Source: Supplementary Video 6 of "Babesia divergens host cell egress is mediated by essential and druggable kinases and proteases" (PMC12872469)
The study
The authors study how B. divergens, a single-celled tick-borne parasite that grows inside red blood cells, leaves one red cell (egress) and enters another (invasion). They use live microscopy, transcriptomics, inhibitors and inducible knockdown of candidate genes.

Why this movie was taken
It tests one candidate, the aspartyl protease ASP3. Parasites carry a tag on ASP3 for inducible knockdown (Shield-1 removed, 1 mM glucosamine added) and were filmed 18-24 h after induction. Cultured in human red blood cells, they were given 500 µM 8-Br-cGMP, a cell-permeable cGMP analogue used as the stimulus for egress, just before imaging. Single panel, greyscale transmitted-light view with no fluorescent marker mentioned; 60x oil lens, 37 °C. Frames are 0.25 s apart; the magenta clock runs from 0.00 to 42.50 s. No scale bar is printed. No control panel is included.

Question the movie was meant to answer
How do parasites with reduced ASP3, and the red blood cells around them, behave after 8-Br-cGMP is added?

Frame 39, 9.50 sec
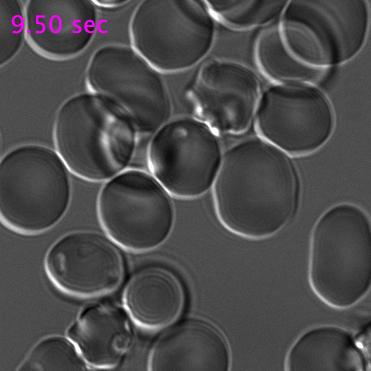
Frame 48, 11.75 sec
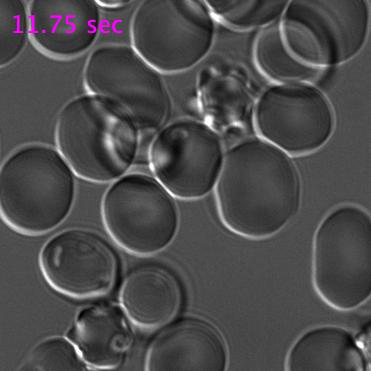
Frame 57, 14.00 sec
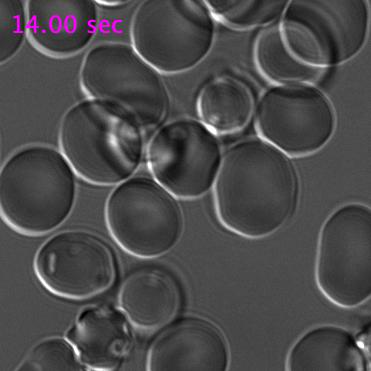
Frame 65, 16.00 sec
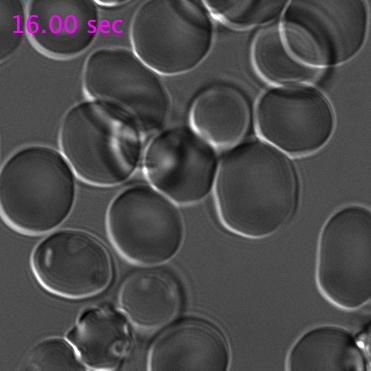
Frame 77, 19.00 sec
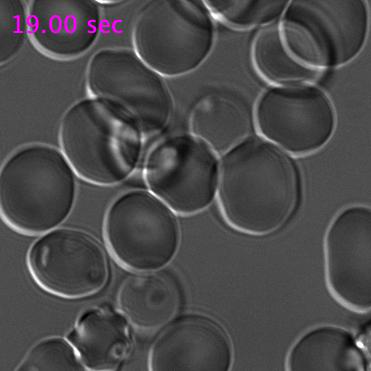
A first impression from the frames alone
Hosts become spheres too small for simple osmotic swelling and do not visibly regain their disc size as ghosts. By eye, both spheres are only about 0.7 of the starting disc diameter, and the ghosts stay close to that size. From standard red cell geometry, swelling at constant surface area should give a sphere nearer 0.8 of the disc diameter, whereas 0.7 fits a sphere of roughly unchanged volume that has lost, folded or internalised about a quarter of its surface. This points to membrane removal or skeletal collapse before lysis, not to a colloid-osmotic burst. A ghost that stays small would mean the change is not simply reversible. The values are eye estimates, the edges carry diffraction fringes, and infected cells may not have normal geometry.

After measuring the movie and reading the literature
Lysing red cells' extra shrinkage is mostly focus
Red blood cells do become smaller balls as Babesia breaks out, but the edge used to judge their size shifts with focus, so these movies do not show that they lose a quarter of their membrane.

Three tests that would settle this cannot be done on these movies: a 3D outline, a host-volume stain before lysis, and a focus series. Membrane area and volume are therefore inferred, and swelling is not shown.

When Babesia divergens breaks out, its host red cell changes from disc to sphere, pales and leaves a ghost. The first reader judged the spheres too small for constant-area swelling and proposed membrane loss.

The shrinkage is real: 2 of 2 hosts here, 4 of 4 traced across three movies. The bright outline falls from about 82-86 to 54-56 px. The lower host then holds 61-62 px on its outer edge over frames 40-76. A similar ring is visible later by eye, but late ghosts could not be traced reliably.

The membrane-loss inference does not follow. In 3 of 4 hosts the edge fringes reverse between disc and sphere. Depending on the fringe, the sphere/disc ratio here is 0.64-0.67, 0.72-0.74 or 0.76-0.84, covering both hypotheses.

A simplified wave-optics model gives true ratios of 0.835 for constant area and 0.722 for constant volume. At the tested focus planes the small sphere reads at most 0.62, 0.69 and 0.77 on the three fringes. Both hosts exceed the first two, the ridge only narrowly. A true ratio of about 0.78-0.84 fits best. The model is brightfield; the paper labels its images DIC.

In the cytochalasin D movie, 1 host keeps its fringe order, and like-for-like edges give 0.79-0.86. One of these, 0.80-0.82, lies below the modelled constant-area value at high focus (0.87), so modest area loss is possible. In wild-type Video 1, ridge and edge ratios (0.57-0.61, 0.68-0.75) taken alone resemble constant volume; only the dark ring (0.83) argues otherwise. Sector readings in the main movie were unstable, with some smaller values.

Near-constant area with a focus artefact is most likely (about 0.65), modest loss next (about 0.2), and loss of a quarter unlikely (about 0.1). Also, a thin flat cell rounds to 0.71 at constant area, so a true 0.7 would not prove loss.

Shrinkage is already in print. The source paper reports rounding-up and, with cytochalasin D, 'a reduced diameter'; Fig 4f,g show these hosts. Sevilla 2018 reports hosts reduced in optical density and size after egress. What remains is a caution about measuring spheres out of focus.

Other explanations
(a) Constant-volume sphering with about a quarter of the membrane lost or folded in: about 0.10. For: raw ridge ratios, Video 1 ridge and edge, crenation of the upper host in frames 44-54. Against: model fringes too small in 2 of 2 hosts here, Video 1 dark ring 0.83, cytochalasin 0.79-0.86 in 1 of 1. Shed or internalised membrane was looked for only by eye, not tested.
(b) Modest area loss, about 5-15%: about 0.20. Fits a true ratio near 0.78-0.81 and the cytochalasin edge; cannot be separated from (best) here.
(c) Thin, flat starting hosts: a flat pancake rounds to 0.71 at constant area by geometry, so even a true 0.7 need not mean loss. Not testable in 2D; may overlap with any of the above.
(d) Effect specific to ASP3 knockdown: about 0.03; the 1 wild-type host measured behaves similarly, but 1 host is too few to compare sizes.
Remaining probability: unknown.

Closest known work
Nearest independent paper: PMC6148197 (Sevilla 2018, passages opened): after B. divergens egress the human red cell is 'reduced in optical density and size', with haemoglobin release proposed; same outcome, but no disc/sphere/ghost ratio. PMC12872469 (source, opened): same event, reduced diameter and rounding, no ratio. PMC10002801 (preprint, opened): same. PMC5824807 (P. berghei gametocytes, only the search opening): host swelling before rupture and vesiculation, other parasite and stage. PMC11731718 (only the search opening): rounding of the P. falciparum vacuole. What is left as new is only the measured ratios and the demonstration that fringe choice decides the answer, which is a caution about method rather than biology.

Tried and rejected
Absolute area from printed scale bars: Fig 4f makes the host about 10 um wide, Fig 1b about 7.7 um, inconsistent. Faint-ghost tracing failed: contours jumped to neighbours or parasites (cytochalasin frames 18-50, ridge 55-80 px; Video 1 frame 60; upper frame 73), so recovery of size is untested there. Neighbour-cell tracing failed on crowded cells, so there is no uninfected size control. Single-sector ridge readings were unstable. Haemoglobin loss from integrated darkness was not run, since lensing dominates contrast. Saponin spheres, a possible positive control, were not traced. No calls remained to add these.

